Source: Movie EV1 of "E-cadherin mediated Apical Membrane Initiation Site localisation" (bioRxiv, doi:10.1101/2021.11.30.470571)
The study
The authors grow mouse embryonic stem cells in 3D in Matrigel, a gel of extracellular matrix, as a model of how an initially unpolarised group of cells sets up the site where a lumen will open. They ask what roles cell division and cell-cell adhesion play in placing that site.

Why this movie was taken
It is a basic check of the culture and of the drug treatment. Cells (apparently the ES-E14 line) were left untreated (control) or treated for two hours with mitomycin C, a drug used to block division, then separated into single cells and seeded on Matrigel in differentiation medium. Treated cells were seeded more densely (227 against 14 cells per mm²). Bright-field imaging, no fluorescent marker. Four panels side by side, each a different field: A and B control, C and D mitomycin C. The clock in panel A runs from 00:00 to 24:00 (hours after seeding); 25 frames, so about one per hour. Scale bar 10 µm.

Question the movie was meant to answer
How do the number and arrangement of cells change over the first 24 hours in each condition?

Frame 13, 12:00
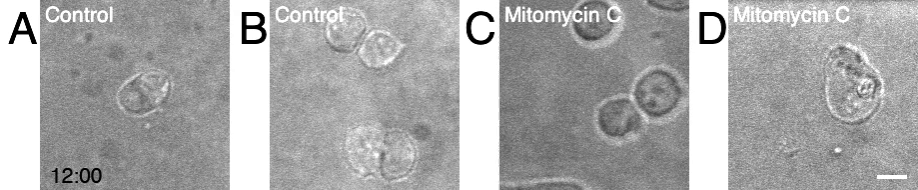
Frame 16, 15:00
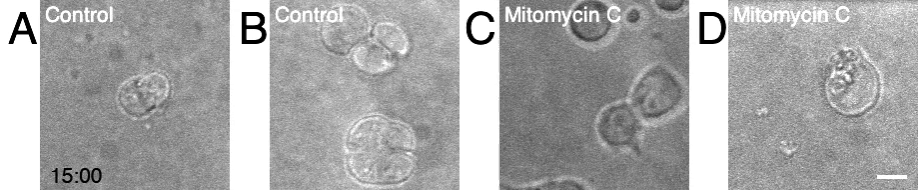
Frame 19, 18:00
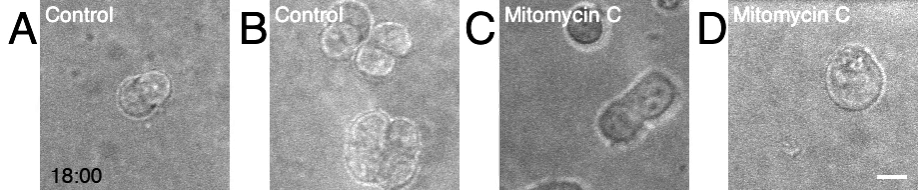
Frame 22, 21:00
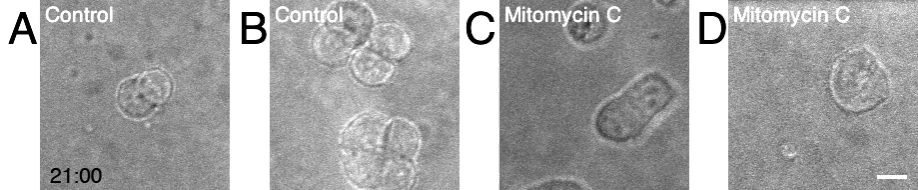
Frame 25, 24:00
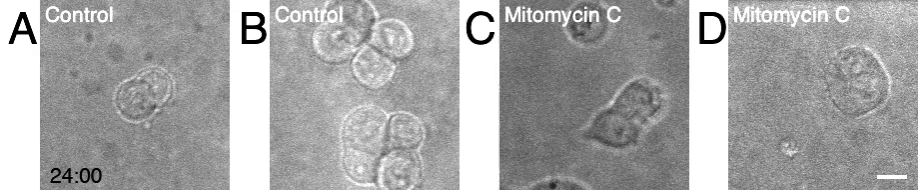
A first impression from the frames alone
Possible cell-in-cell event or fusion: two bodies become one outline within an hour, then an inner granular body disperses. Seen: two outlines meet at 11:00. At 12:00 there is one larger outline with a round granular body against one side. The body breaks into coarse granules by 15:00-16:00, the granules thin out later, and no internal boundary returns by 24:00. By eye, the single outline is larger than either body before. Inference: this order could fit engulfment of one cell followed by its breakdown (entosis-like), or fusion. Ordinary compaction would be expected to leave a boundary, as in C. Stacking in depth or loss of one cell from focus remains possible.

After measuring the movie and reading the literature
Two touching bodies round up; contents turn grainy
In one field of drug-treated mouse stem cells, two touching bodies closed into one outline within an hour and showed coarse grains for about eight hours; ordinary clustering with a damaged cell or debris fits best, but this bright-field movie cannot show whether one cell took up another.

The decisive tests, z-stacks with membrane and death markers, cannot be run on this movie. Whether one cell went inside another is therefore unresolved, and this is one event in one of two treated fields.

When division is blocked, these cells can build a cluster only by meeting. In panel D two touching bodies (221 and 258 µm²) share one outline an hour later. Debris stays put and no frame jump occurs. The new outline is 1.2-1.7 times either body but 0.65-0.78 of their summed area; with an assumed shape it keeps 0.78-0.95 of the volume. Each frame was traced once and thickness is unknown.

Two details change the reading. The upper body was probably already a pair, closing from two lobes by 04:00; the authors call D a '>2-cell' cluster. And the granules are not one body dispersing: a refractile body and a crumpled upper lobe coexist at 12:00, the strongest texture moves about, and at 15:00 it reaches the rim. Texture peaks near 4, as in a neighbour that visibly dies.

The first reader took the missing boundary as a clue. It is not one. My line detector could not find the junction even in control doublets, C loses its contact line yet shows two lobes again at 24:00, and stained treated clusters keep interfaces inside rounded outlines.

What speaks against plain clustering is speed. D shortens from 36.4 to 26.9 µm in one hour; C goes from 31.0 to 29.3 µm in eight and keeps its area. EV2 D takes about seven hours, and EV2 B is still two-lobed at 18:00. So D is quicker than 3 of 3 clear comparisons. Only D's own early lobes come near.

I put compaction with a damaged cell or debris, not taken up, at about 45%; uptake of a dying partner at 22%; compaction with ordinary granules at 10%; focus or stacking at 8%; live invasion and fusion at 5% each. Damage, its cause and the role of E-cadherin in this event are inference.

The source reports the clustering, not the granules, and no figure opened shows panel D. The nearest paper opened, PMC7290028, already shows mouse epiblast cells engulfing dying neighbours. What is left as new is a single unlabelled candidate in division-blocked ES cells. Deposited images (S-BIAD473), not examined, might contain the z-planes that would settle it.

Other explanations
1. Uptake of a dying cell or fragments (efferocytosis), about 22%. For: granules appear with the rapid merger and fade inside the outline by frame 21; known in mouse epiblast. Against: enclosure unseen; mass at the rim at frame 16. Untested: death and lysosome markers.
2. Compaction with ordinary granules of living cells, about 10%. For: the panel A control cell has moving bright granules (supplied frames). Against: texture rises well above the cells' own earlier level.
3. One body leaves focus or lies above the other, only one outline seen, about 8%. For: one plane, rim sharpness changes, area falls. Against: outline 1.2-1.45x even the larger body; upper lobe still visible joined at frame 13.
4. Live-cell invasion (entosis), about 5%. For: fast loss of projected area. Against: no inner outline or vacuole seen in 13 of 13 merged frames, though a thin one could be missed.
5. Membrane fusion, about 5%. For: no visible boundary to 24:00, volume roughly kept. Against: the boundary test has no power, and very few hybrids form when ESCs are mixed with themselves.
6. Splice, drift, display or other, about 5%: first two not supported.

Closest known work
Nearest opened: PMC7290028 (keyword passages): time-lapse in mouse epiblast, apoptotic bodies of aneuploid cells engulfed by neighbours, ICMs in Matrigel. Same: possible clearance of damaged pluripotent cells. Differs: labelled embryo chimeras, aneuploidy. Left as new here: only a single unlabelled candidate in division-blocked ES cells.
PMC8085119 (opened, passages): more than 20% of apoptotic cells in mouse blastocysts engulfed by neighbours; stained embryos, no ES clusters.
PMC5101832 (opened, passages): mouse ESCs enter mesenchymal stem cells by entosis or fuse with them, inner ESCs can be degraded; different host; very few ESC-ESC hybrids.
PMC9753465 (opened by keyword): published version of the source.
PMC5505699 and PMC6695441 (abstracts only): mitotic entosis; phagocytosis by 21 normal tissue lines.

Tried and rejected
Junction-line detector: failed positive controls in A and B, so not used to claim presence or absence of a junction in D. Fixed-line contrast in C: works on the open contact, but is 15 at frame 21 and 6.6 at frame 25 with two lobes visible; through D's upper body it is noise (4-25). Automatic contour: undercuts the rim in frames 13 and 16-18; kept only as cross-check. Panel A fixed-aperture granularity (1.1-1.5): different gain, not used. Earlier statement that both EV2 panels reach a near-single smooth outline: withdrawn for panel B. Splice or stage jump: rejected. EV3, EV4: wrong stage. Searches for homotypic ESC cell-in-cell and ESC phagocytosis: no closer case.

